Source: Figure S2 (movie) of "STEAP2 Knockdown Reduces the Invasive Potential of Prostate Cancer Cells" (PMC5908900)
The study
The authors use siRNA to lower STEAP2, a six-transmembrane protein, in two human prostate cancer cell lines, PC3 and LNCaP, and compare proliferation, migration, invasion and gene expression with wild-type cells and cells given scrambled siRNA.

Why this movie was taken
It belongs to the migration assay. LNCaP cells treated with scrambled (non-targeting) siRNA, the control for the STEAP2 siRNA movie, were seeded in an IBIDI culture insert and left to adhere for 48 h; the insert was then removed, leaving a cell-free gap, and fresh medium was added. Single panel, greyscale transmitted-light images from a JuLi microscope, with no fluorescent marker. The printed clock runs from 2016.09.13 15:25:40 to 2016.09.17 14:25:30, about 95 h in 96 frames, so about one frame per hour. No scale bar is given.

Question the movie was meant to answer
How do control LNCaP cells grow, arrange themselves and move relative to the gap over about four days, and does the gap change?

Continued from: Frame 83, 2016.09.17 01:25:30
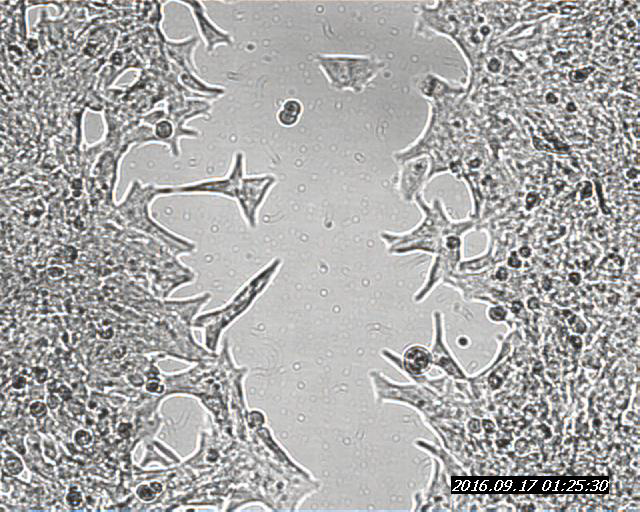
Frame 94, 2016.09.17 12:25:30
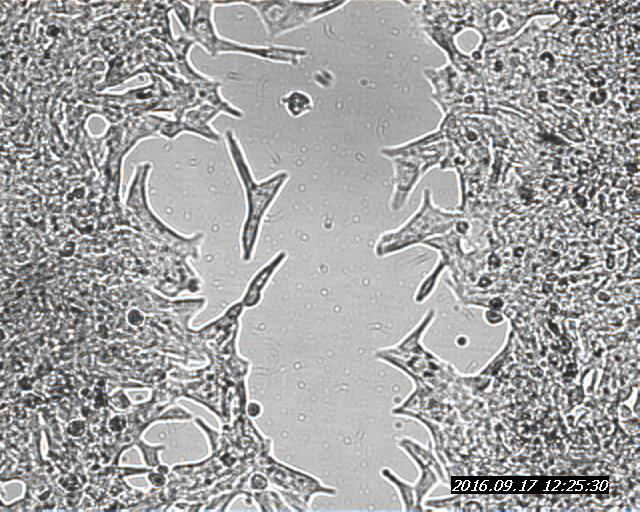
The control cells again trade anchorage for mobility, so the gap still does not close. On the network's side, the multi-armed cell stretched its rear to a faint thread within three hours. The rear thickened again for about two hours, while a margin process touched it, and then parted within the next. The cell contracted into a Y-shape lying along the gap and has hardly advanced since, probably because its remaining arms pull against each other. The narrow spindle below crawled outward but stayed linked by a thin waist.

Opposite, the migrant's sphere became dark paired bodies within two hours, then flattened into the margin by three. This supports mitosis, though cleavage was missed. Its site is now a broad, pointed front. Above, an enclosed hole has opened to the gap.

The detached broad cell was not stalled for long: it narrowed, forked and moved along the gap. A broad cell now reaching the network's margin there is probably the same one.

The isolated pair's cleft faded until it looked like one compact oval, perhaps because the two cells pressed together more closely; a single cell is still possible. Its surface is now knobby, which suggests apoptotic blebbing after prolonged weak adhesion, though renewed protrusion is possible.

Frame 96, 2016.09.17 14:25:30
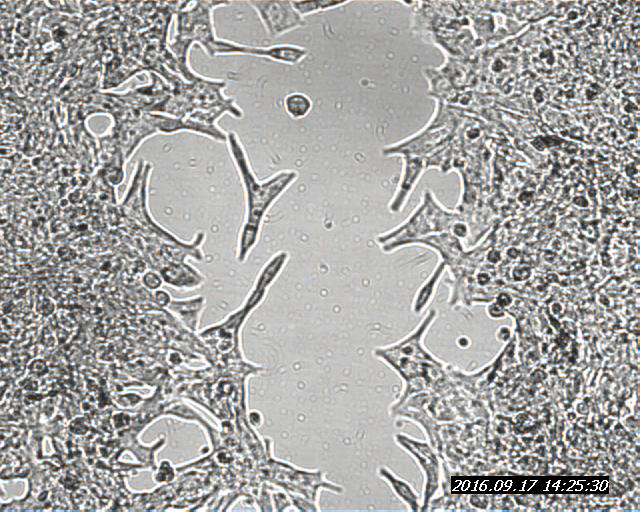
After about 95 h, the control cells are still motile but have not closed the gap, although they have covered a little over half of the substrate that was free at the start. Over these two hours, gains are again small and local. On the network's side, the narrow spindle's thin waist filled out into a more even strand, so this link was strengthened, not broken. Above it, the Y-shaped cell stayed in place with slightly longer arms, fitting balanced traction. In the uppermost strand, a cell body swelled near the tip while its rear thinned, probably the nucleus and cytoplasm moving forward.

At the inner end of a notch in this margin, two round cells appeared within an hour and persisted together; they could be daughters or cells rounding as the notch opened. Opposite, a small hole in the upper margin filled within an hour, while a broad process below narrowed to a bar.

The isolated body's knobby surface became smoother within the last hour, so my apoptosis suggestion weakens; it may have been blebbing reversibly, though its viability is unknown.

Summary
LNCaP control cells invade free substrate as loosely joined strands: traction extends them, cell-cell contacts restrain them, and contractile recoil often undoes the gain. During the first day, repeated retraction left little net advance. Branched networks then enclosed holes and broke (14 September 16:25 to 15 September 13:25). Division added cells from the first evening (13 September 19:25–21:25), with strong sequences at 15 September 15:25–18:25 and 16 September 14:25–18:25, and daughters respread within hours. From 15 September 22:25, parted tethers freed cells. One crossed to the network within about four hours, and another crossed the opposite way by 16 September 15:25.

My hourly notes stressed the lack of closure, but the gap narrowed substantially. Free substrate fell from about half of the field to about a quarter, and the typical clear width, counting strands, fell by more than half; ignoring thin strands, the two layers still came more than a third closer. Most of this happened between 14 September 16:25 and 16 September 09:25, after which narrowing slowed. Meanwhile the layers behind became densely packed, so growth filled holes as well as possibly pushing the edges. At 95 h the gap was still open.

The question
The movie answers it partly. Control cells multiply, change from a patchy layer into a crowded one, and send out spindle cells, strands and broad fronts that repeatedly retract. The gap narrows without closing, as 13 September 15:25, 15 September 09:25 and 17 September 14:25 show; a stage shift cannot explain this because both margins approach each other. The frames from 15 September 21:25 to 16 September 15:25 show active crawling and crossing.

How much narrowing comes from migration and how much from proliferation remains unresolved, since division was not blocked and hourly sampling loses cell identities. In other LNCaP cultures a doubling time near 36 h is reported [PMC4223027], so two or more doublings could fit into these four days. With one field, this movie cannot show what STEAP2 does; the single companion knockdown field also narrows, at least as much, so the comparison needs replicate fields.

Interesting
1. Losing a tether sometimes freed a cell to cross the gap (15 September 22:25 to 16 September 15:25), whereas other cells recoiled. Cell-cell adhesion may act as a brake as well as a support. The crossings are fairly certain, the cause is not. Laser-cutting tethers, or perturbing cadherins while imaging every few minutes, would test this.

2. The edges advanced for about two days, then nearly stopped after 16 September 09:25 although cells kept dividing and crawling. Growth pressure may be poorly transmitted through a weakly cohesive layer, cells may pile up, or motility may fall with crowding. The slowing is clear, the mechanism a guess. Nuclear tracking, confocal sections and a proliferation block would separate these.

3. One cell detached from the margin on 14 September, moved into the gap and then stayed mostly compact for days, although other freed cells respread within hours. It enlarged, became two-lobed within an hour on 16 September 05:25, and blebbed near the end, so it probably grew and divided without lasting spreading. Neighbours may supply matrix or adhesion signals that it lacked, or it may be damaged. My confidence is low, with only one cell. Sparse plating on coated and uncoated substrate, with viability dyes and margin-conditioned medium, would test it.

